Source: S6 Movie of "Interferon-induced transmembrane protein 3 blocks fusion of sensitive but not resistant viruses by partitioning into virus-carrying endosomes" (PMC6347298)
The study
The authors tag the interferon-induced antiviral protein IFITM3, found mainly in late endosomes, with fluorescent proteins. They follow single virus particles entering living human lung epithelial A549 cells, to test how IFITM3 location relates to virus fusion.

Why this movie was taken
It is one of the single-particle examples in A549 cells stably expressing IFITM3-imTFP1 (blue). The particles are HIV-1 cores carrying influenza A (H1N1 WSN) HA and NA, labelled with free mCherry (red, a content marker that can escape through a fusion pore) and YFP-Vpr (green, stays with the core); a particle with both looks yellow. Viruses were bound in the cold and entry was started with warm buffer. Z-stacks were taken about every 6-8 s; whether this view is a projection or a single plane is not stated. Single panel; printed clock (h:min:s) runs from 0 to about 1 h; playback is slowed in places. White arrows are the authors'. Scale bar 3.3 µm.

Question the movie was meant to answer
Where is the particle relative to IFITM3 signal over time, and do its red and green signals change, and if so when and where?

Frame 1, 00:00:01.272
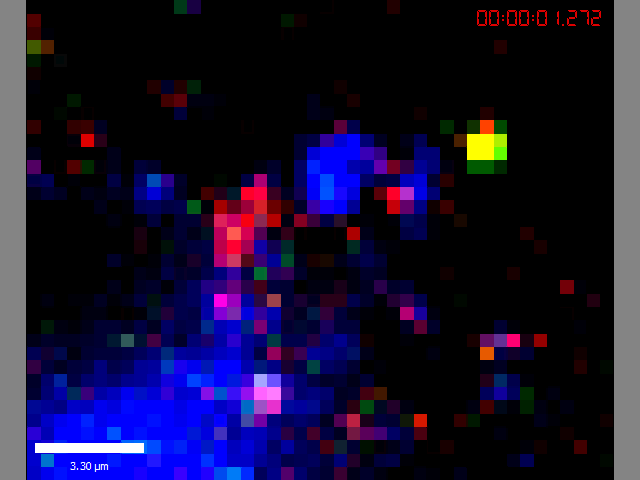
The particle under study, an HIV-1 core wrapped in a membrane carrying influenza HA and NA, is still intact and lies apart from the cell's IFITM3 compartments. Its free mCherry and core-bound YFP-Vpr coincide in one compact spot, separated by a micron or more from the nearest clear IFITM3-imTFP1 signal. Only about a second after warming, it is probably still at the cell surface, where HA binds sialic acid, though neither the plasma membrane nor depth can be seen here.

In influenza entry generally, endocytosis carries the virus into increasingly acidic endosomes. Low pH refolds HA, which merges the viral and endosomal membranes and opens a pore. A pore would let mCherry escape while Vpr stays with the core; loss of both signals would instead suggest degradation or departure from view. IFITM3, a membrane protein concentrated in late endosomes, is known to hinder this fusion, so the particle's location when its content changes matters.

Here IFITM3 fills a dense region, probably the crowded endosomes of the cell body, plus separate peripheral compartments. Several spots with mCherry-channel signal but little YFP lie on or beside IFITM3. They could be autofluorescent endosomes, Vpr-poor particles or mCherry released earlier, so they are not evidence of fusion.

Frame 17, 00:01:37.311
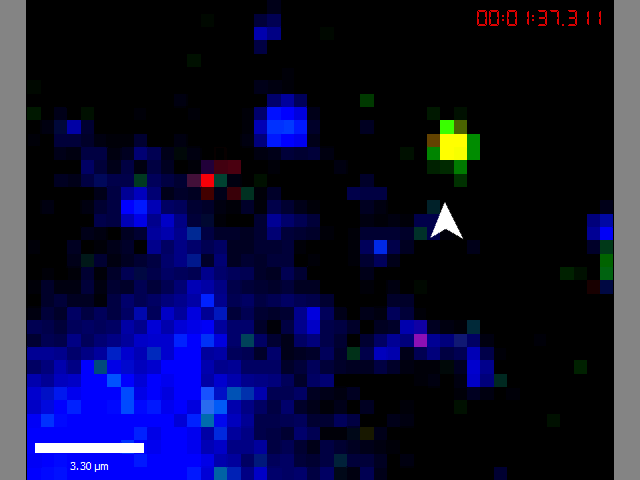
The virus particle remains intact and has not entered an IFITM3 compartment. Free mCherry and YFP-Vpr still share one compact spot, so there is no sign of a fusion pore. Its rim looks slightly richer in Vpr signal, but the centre keeps both labels, so this is not content loss.

The particle shifts about 1 µm toward the cell, mostly in the first 50 s, then nearly stops. That could be drift of virus bound to receptors on the membrane, or early uptake; these frames cannot tell which. The peripheral IFITM3 compartments are more mobile. The large one moves more than a micron away from the particle, while a smaller one comes close beside it by about 49 s, then disperses or leaves without clear overlap. Such movement probably reflects motor-driven endosome transport.

The mCherry-only spots fade across the field while the particle stays bright, which fits bleaching autofluorescence better than many separate viral events, though movement out of focus may contribute.

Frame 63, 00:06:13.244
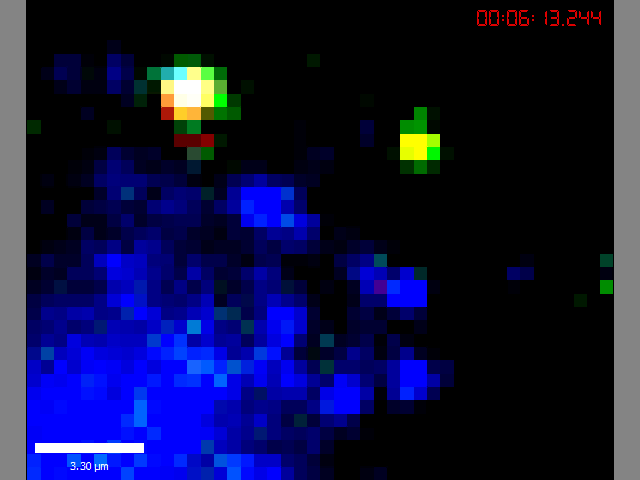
The virus particle still holds its contents, with free mCherry and YFP-Vpr together in one spot after six minutes, so no fusion pore has released mCherry. It creeps about 1 µm toward the IFITM3-rich area, mostly after 3 min, and remains microns from any bright IFITM3 compartment. It may already be in an early, IFITM3-poor endosome, but without an endosome or acidity marker, surface drift fits equally well.

The large peripheral IFITM3 compartment reverses its earlier course in places and ends some 2.5 µm nearer the cell body, probably by microtubule transport.

A second double-labelled particle sits beside a small IFITM3 spot at 3–4 min, then leaves toward the field edge; shared transport is possible but unproven. A much brighter body enters and jumps microns in varying directions. Its signal in all channels could be a virus clump, IFITM3 cargo, debris or spectral bleed-through, and its offset channels probably reflect motion between exposures, so they do not show content release.

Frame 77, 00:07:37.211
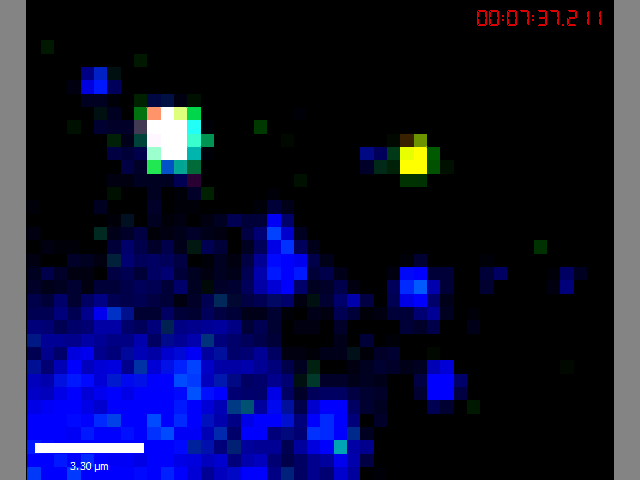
The virus particle is still intact and probably waiting: at 7.6 min free mCherry and YFP-Vpr remain together, so no fusion pore has released its contents. It settles about 0.5 µm nearer the IFITM3-rich area, mostly early on, then stays almost in place. A faint IFITM3 spot lies 1–2 µm away for much of the interval and closest at the end, but does not clearly overlap it. That could be a small endosome passing by; proximity alone does not show that the virus has reached an IFITM3 compartment.

The nearest large IFITM3 compartment moves 1–2 µm inward, mainly between 6:49 and 7:13, and appears stretched, with a separate piece beside it at 7:25. Tubulation under motor pull or two adjacent endosomes could explain this.

The bright body wanders over about 2 µm, including a step of just over 1 µm toward the cell body between 7:13 and 7:25, and carries signal in all channels. An IFITM3-channel extension at 7:25 is gone 12 s later, so contact with an endosome or motion between exposures is more likely than stable IFITM3 recruitment.

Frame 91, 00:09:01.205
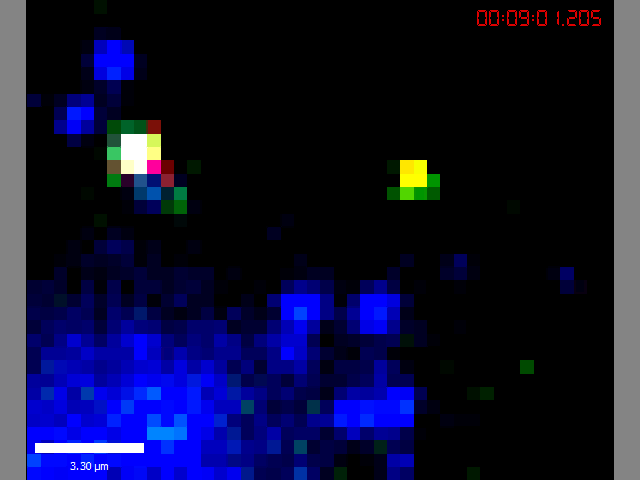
The virus particle is still waiting with its contents intact: free mCherry and YFP-Vpr stay together at nine minutes, while the uneven Vpr fringe shifts from frame to frame and does not suggest content loss. The particle moves only about 0.4 µm. The faint IFITM3 spot that lay beside it fades within about 25 s without merging, which supports a passing endosome rather than arrival in an IFITM3 compartment.

The IFITM3 compartments are much more active. The one nearest the particle moves over 1 µm toward the cell body, mostly after 8:25. Two others below it converge between 8:01 and 8:25 and then appear as one elongated structure, which could be endosome fusion, tethering or simple overlap. Another stretches, appears as two pieces at 8:49 and is nearly joined again at 9:01, suggesting tubulation or two endosomes touching repeatedly.

An IFITM3 compartment abuts the bright body at 7:49, then separates, so this contact is transient. The faint mixed-signal tail at the end could be a second small object and is not evidence of content release.

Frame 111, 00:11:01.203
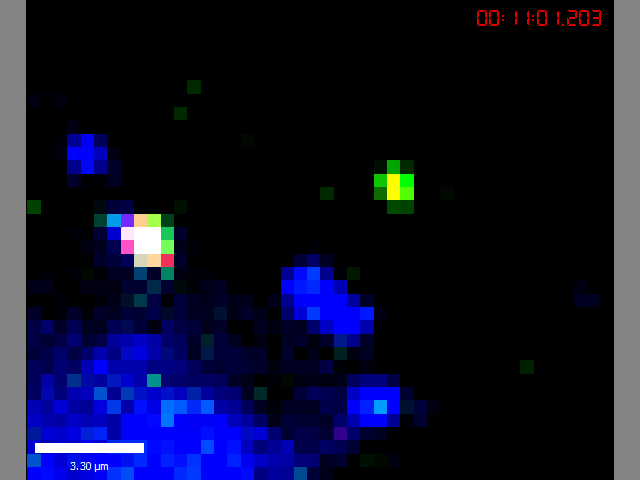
The virus particle probably still holds mCherry inside its envelope, as mCherry and YFP-Vpr remain together at 11 min. The mCherry-positive core narrows at 10:01, broadens at 10:25, then narrows again with Vpr signal around it. That fluctuation is not yet a lasting loss, and movement or focus could explain it. The particle creeps about 0.7 µm toward the cell body, mostly after 9:37, but stays more than 3 µm from the edge of the nearest bright IFITM3 compartment.

That compartment is being remodelled. By 9:37 it stretches outward, while its neighbour dims and is gone by 10:01; merging or departure from focus could explain the loss. The elongated compartment then swings around over the next minute, probably as motors and tethers pull on a tubular endosome or on two attached endosomes.

The bright mixed-signal body moves about 2 µm toward the IFITM3-dense region within 12 s, then wanders near its edge. Such a burst suggests microtubule transport, but its identity remains uncertain.

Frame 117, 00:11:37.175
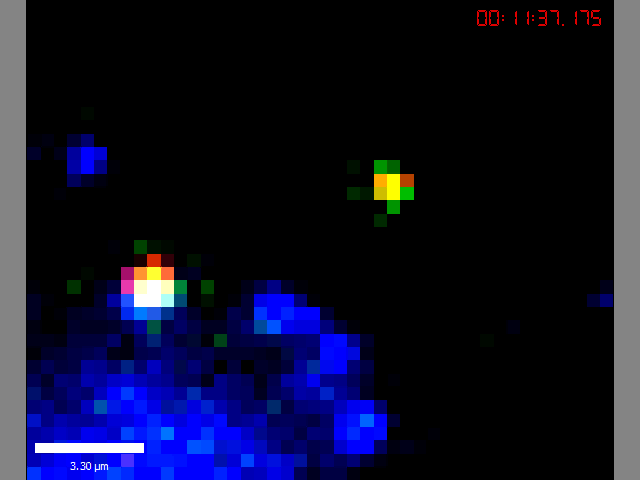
The virus particle remains intact and nearly stationary. At 11:37 mCherry still coincides with YFP-Vpr and covers a wider part of the spot than at 11:01, which supports reading the earlier narrowing as fluctuation rather than escape through a fusion pore. The particle is probably still on the surface or in an IFITM3-poor endosome.

The IFITM3 compartments move away from it, widening the gap to the nearest bright one from about 3 to more than 4 µm. The elongated compartment holds together at 11:13, then by 11:25 appears as two lobes joined by a thin, dimmer bridge. Both lobes lie nearer the cell body at 11:37. Stretching of a tubular endosome by motors, or two tethered endosomes pulling apart, would fit; complete fission is not shown.

The bright mixed-signal body travels about 1.5 µm toward the cell body, mostly in the first 24 s, then stalls at the edge of the IFITM3-dense region, consistent with directed transport. Its overlapping IFITM3-channel signal still does not establish IFITM3 recruitment.

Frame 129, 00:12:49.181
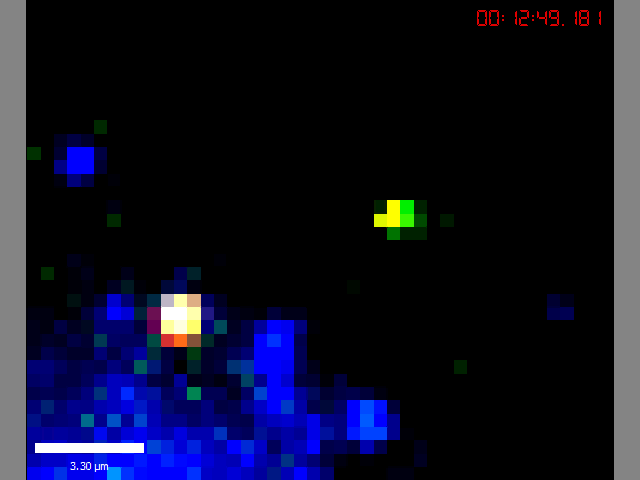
The virus particle is still intact: after almost 13 min, free mCherry still overlaps YFP-Vpr. The mCherry area shrinks around 12:01–12:13 and recovers by 12:25, again reversible and unlike escape through a lasting pore. The particle creeps about 0.9 µm toward the cell body, faster at first, yet remains more than 4 µm from the nearest bright IFITM3 compartment. Slow surface drift and early endosomal transport both remain possible.

The two lobes seen earlier have not separated. They line up as one elongated compartment by 12:13, shorten into a rounder body at 12:37 and stretch again by 12:49. This argues against completed fission and fits a flexible tubular endosome, or tethered endosomes, under changing motor pull.

The bright mixed-signal body moves over 1 µm outward, pauses, then returns further inward, probably by bidirectional microtubule transport. A small IFITM3 spot stays behind during the outward run, so some of the IFITM3 signal at its edge came from a neighbouring compartment.

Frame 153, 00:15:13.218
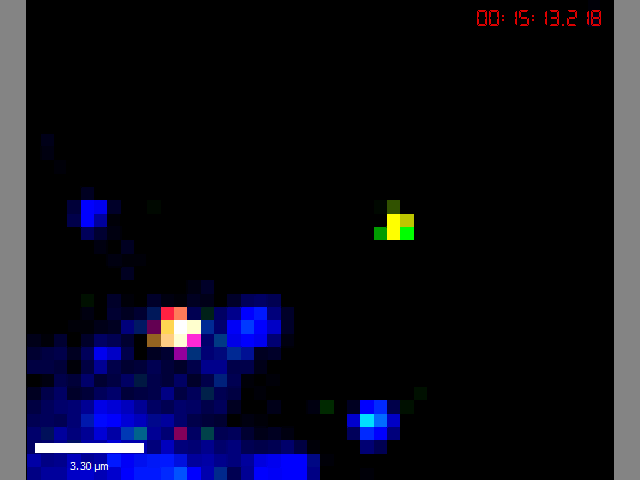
The virus particle is still waiting, with mCherry and YFP-Vpr together and no lasting content loss. The mCherry-rich area narrows around 14:25–14:49 and broadens by 15:13, again a reversible fluctuation. The inward creep pauses: the particle slips back about 0.4 µm by 13:37–13:49, then regains this and ends only about 0.3 µm farther in, some 5 µm from the nearest bright IFITM3 compartment. It is probably tethered, on the surface or in an endosome that is not being hauled steadily along microtubules.

The elongated IFITM3 compartment appears as two lobes at 13:13, then one rounded body from 13:37. The lobes may have rejoined, or one may have slipped into the crowded cell body, so lasting separation can no longer be ruled out.

The bright mixed-signal body moves over 1 µm inward by 14:49, then about 1 µm back by 15:13, as the rounded compartment also shifts outward. Shared tracks or local cytoplasmic movement could explain this; field drift is unlikely, because the outlying compartment nearest them stays put. The two bodies do not merge.

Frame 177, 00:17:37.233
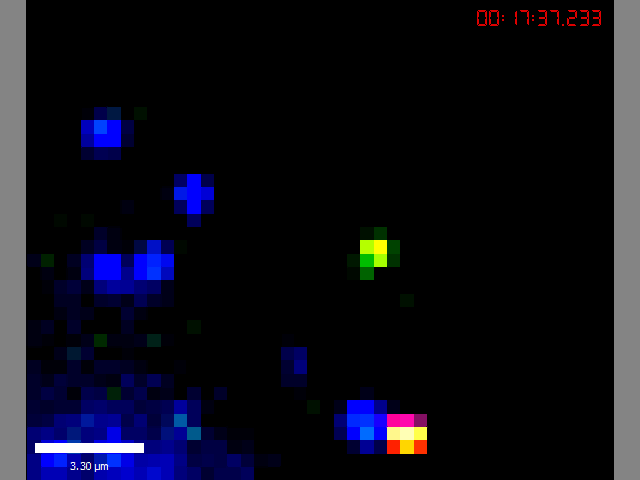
The virus particle is still intact and far from IFITM3, although another labelled body passes close by. The bright mixed-signal body leaves the IFITM3-dense edge and comes to about 1.8 µm from the virus, centre to centre, at 15:49, then moves away by 16:13. mCherry still overlaps YFP-Vpr afterward and at 17:37, so this near pass neither releases nor carries off the virus. The particle resumes its slow creep, about 1 µm toward the cell body with the clearest step after 17:13, yet no bright IFITM3 compartment comes closer than roughly 3 µm.

The body covers more than 4 µm in each of two successive 24 s intervals, turning beside the virus in between. Motor transport along different tracks could explain this, but its identity and location inside the cell remain unproven. It reaches the outlying IFITM3 compartment by 16:13, overlaps it from 16:25 to about 17:01, then sits beside it. That suggests transient docking or crossing at different depths, not merger. Its weaker IFITM3-channel signal while travelling alone suggests that neighbouring compartments supplied much of the earlier overlap.

Other IFITM3 compartments move several microns through the periphery, one entering from beyond the field, so late endosomes are probably being redistributed. Their identities cannot all be followed.

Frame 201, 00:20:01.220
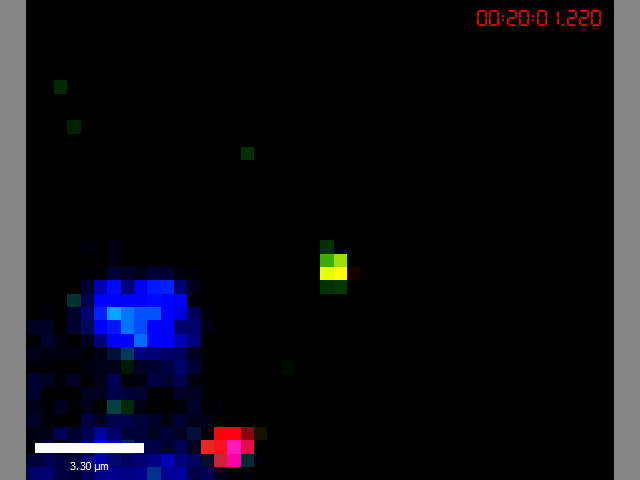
The virus particle is still intact, with mCherry and YFP-Vpr together at 20 min, so no fusion pore has released its contents. It creeps steadily about 1.3 µm toward the cell body, far slower than motor-driven endosomes run, so surface drift or a tethered early endosome both still fit. It remains more than 3 µm from bright IFITM3.

The IFITM3 compartments gather instead. Two lie close together by 18:25, and the two outer ones move inward. By 18:49 all four appear as one irregular cluster, which rounds up and stays together. Several bright subregions persist inside it, so clustered or tethered late endosomes are as likely as completed fusion.

The mixed-signal body overlaps its IFITM3 neighbour again at 18:01, and both shift over 3 µm inward by 18:25, suggesting brief co-transport rather than mere crossing. They then separate at the field edge. An mCherry-rich body, probably the same one, comes within about 2.5 µm of the virus at 19:37, then runs over 3 µm back without touching it.

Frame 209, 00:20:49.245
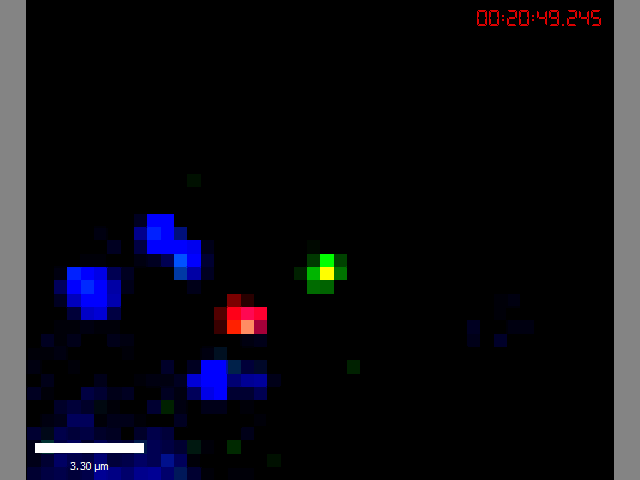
The IFITM3 cluster comes apart, so the four compartments had probably not fused into one but were late endosomes held or crowded together. By 20:25 one compact compartment sits apart from the rest. By 20:49 it is elongated, a rounded one lies closer to the cell body, and a third lies below them. The third could have come from the cluster or from the dense region, and fission of a briefly fused endosome remains possible.

The mCherry-rich body touches this third compartment at 20:25, then runs over 3 µm outward within 24 s and leaves it behind. It has little IFITM3 signal once clear, which fits brief contact and separate motor transport rather than merger.

The virus particle stays nearly still, more than 3 µm from bright IFITM3, while the mCherry-rich body stops 2–3 µm away. Its mCherry-rich area has narrowed with Vpr dominating the rim, but a centre with both labels persists. Earlier narrowing reversed, so this is not yet evidence of a fusion pore.

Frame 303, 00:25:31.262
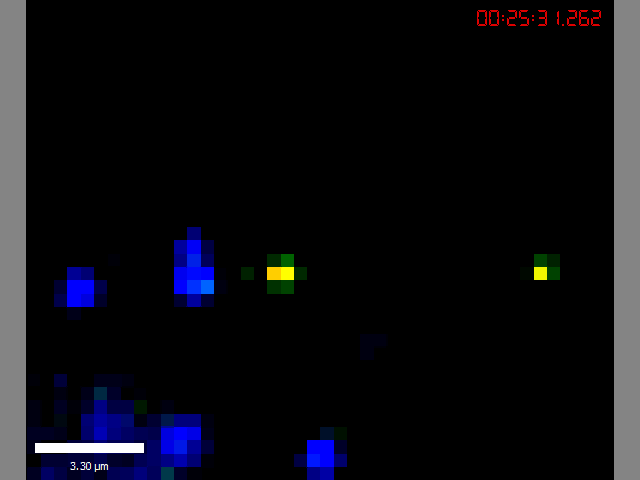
The virus particle has its first clear contact with an IFITM3 compartment and comes away intact. The compartment lies about 3 µm off at 23:19, jumps alongside within 6 s, overlaps the particle from 23:37 to 23:49, lies beside it again at 24:01 and is about 3 µm away by 24:13–24:19. Free mCherry and YFP-Vpr coincide throughout and still do at 25:31, when mCherry fills more of the spot than at 20:49, so that narrowing was not escape through a pore.

The particle keeps creeping inward, about 1.4 µm overall, and is not carried off with the compartment, nor does it keep any clear IFITM3 signal. This fits brief docking of a late endosome against a virus-bearing, IFITM3-poor endosome, or a kiss-and-run exchange too small to see; passage at another depth is also possible. Lasting delivery into the IFITM3 compartment is unlikely.

The mCherry-rich body also visits and leaves the virus unchanged. It comes to about 2 µm at 21:01–21:13, overlaps an IFITM3 compartment at 21:25, runs more than 8 µm off by 22:13, returns to within 2 µm at 22:49 and is beside IFITM3 near the field edge at 23:13. It is out of view by 23:19, before the contact. A second double-labelled particle, about 8 µm away at 25:31, is probably another virus.

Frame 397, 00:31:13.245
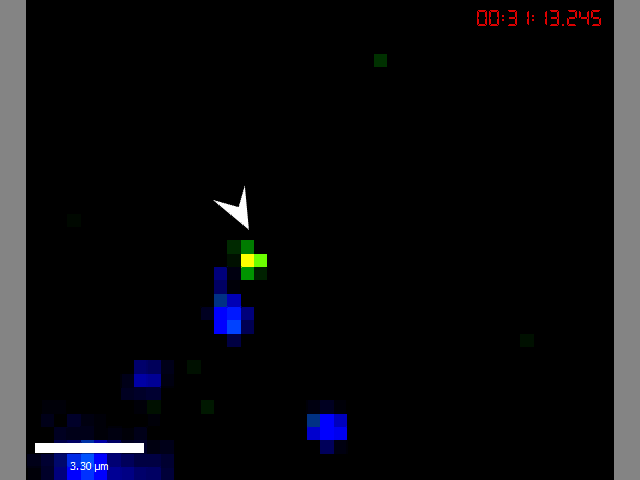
The virus particle still holds mCherry alongside YFP-Vpr at 31:13, so content has not been released. Its mCherry fluctuates without a sustained decline: it is strong at 28:31, rivals or exceeds Vpr at 29:43 and again at 30:49, and in between shrinks to a small centre. Noise, focus or motion between exposures explains this better than a leaking pore, because signal lost through a pore should not come back. The particle creeps about 1 µm further inward.

IFITM3 compartments first clear away from the particle by 27:07. Two then approach it as separate bodies, touch each other at 30:07 and are apart again by 30:13–30:19, so this looks like brief contact between endosomes rather than one dividing. One moves 2–3 µm toward the cell body, while the other stays 1.5–2.3 µm from the virus, centre to centre. This nearer one repeatedly reaches out: a small piece lies between it and the virus around 30:13–30:19, a thin process points toward the virus at 30:37, and another comes beside it at 31:13. A tubulating late endosome could be touching the virus-bearing compartment, but the virus remains outside the main IFITM3 signal, with no sign of lasting merger.

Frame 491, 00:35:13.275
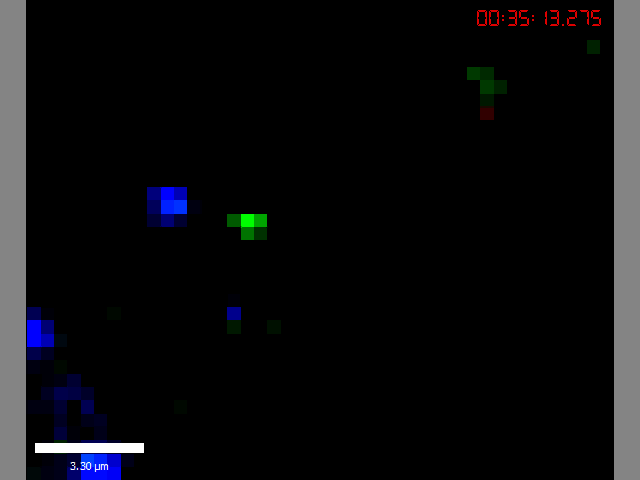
The virus has most likely fused: free mCherry is still present at 31:13, undetectable in the next image at 31:19 and does not return through 35:13, while YFP-Vpr persists at similar strength. Acid-triggered HA probably opened a pore that let mCherry dilute into the cytosol within about 6 s, leaving the Vpr-labelled core behind. Abrupt, lasting loss of one label argues against the whole particle leaving focus or being degraded. Bleaching is also unlikely, because mCherry had held roughly level before the drop, and a second, distant particle still shows mCherry at 33:25–33:49. In the study's control cells without added IFITM3, content is lost just as abruptly.

The loss happens outside bright IFITM3, but just as a contact ends. The nearby compartment's thin process, beside the virus at 31:13, is only a faint spot about 1 µm away at 31:19, with the main body 2.2 µm off; the body then retreats beyond 3 µm by 31:49. The pore therefore probably opened in an IFITM3-poor endosome. Faint IFITM3 signal returns to the edge of the core, clearest at 32:19–32:49, so low levels or an effect of the contact cannot be excluded.

After 32:31 the core shifts about 1.3 µm outward, reversing its creep. An IFITM3 compartment comes within about 2 µm and ends about 2.5 µm away, without contact in these frames.

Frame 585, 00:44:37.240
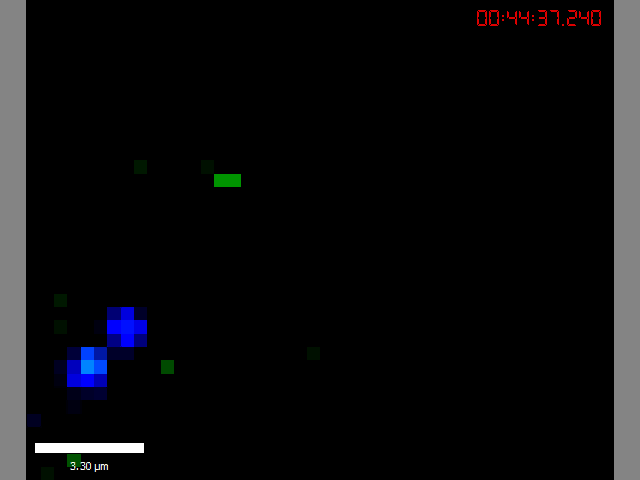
The viral core now persists without its fluid content: mCherry stays absent for another nine minutes while YFP-Vpr remains, strengthening the case for fusion through a lasting pore over a reversible fluctuation. The core wanders over 1 µm, mostly away from the IFITM3-rich area. It could be free in the cytosol or still attached to the endosome it fused with. Its Vpr signal holds roughly steady through 43:01, then is weaker at 44:37. Focus, bleaching or Vpr shedding could explain this, and one frame cannot decide; in other A549-derived cells, cores of another pseudovirus lost YFP-Vpr within about 15–20 min of fusion [PMC4625717], and this core is now 13 min past it.

IFITM3 compartments never overlap the core in these frames. A bright one lies about 2–4 µm away until 39:49, although it is not the same one throughout; a faint one comes within about 2 µm, then disappears. By 43:01 the nearest bright compartment is about 7 µm away. Two sit side by side at the end without clearly merging. Extra signal inside the brightest compartment, from about 39:37 to 42:01, could be cargo, autofluorescence or bleed-through.

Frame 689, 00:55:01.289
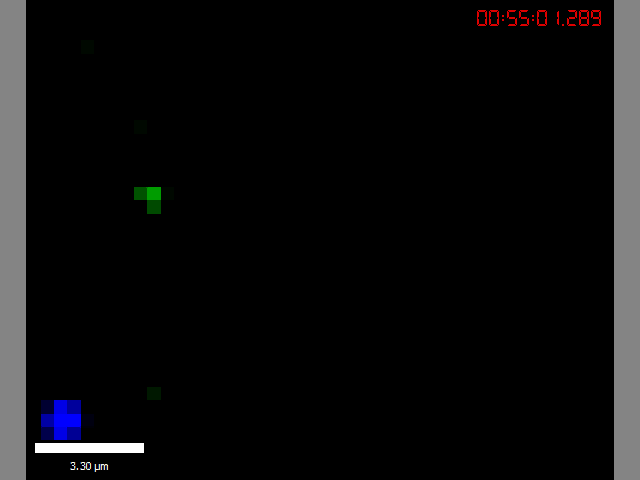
The viral core persists without its mCherry for more than 20 minutes after the loss, which further supports full fusion over a flickering pore. YFP-Vpr is still visible in a small spot at 55:01 but is fading: it flickers from frame to frame, yet its average falls by about a third by 45–47 min and to less than half of its earlier level by 53–55 min. Vpr leaving the core would fit, since other pseudovirus cores shed tagged Vpr over minutes to an hour after fusion [PMC4625717]; bleaching or a slow focus change could do the same.

The core now drifts about 2.4 µm, reversing its outward wander. It moves slowly until 48:13, pauses, then shifts most after 51:25. Net speed stays far below typical motor runs, fitting a core diffusing in crowded cytosol or riding a slow endosome.

IFITM3 plays no visible part: its compartments stay about 5 µm or more away. The adjacent pair joins into one body by 44:49, with bright subregions inside, so tethering is as likely as fusion. A second compartment, possibly one arriving from the field edge, lies beside it by 46:49. Both reach the edge, and IFITM3 compartments are nearly all out of view by 49:49. One is present again at 55:01, of unknown identity.

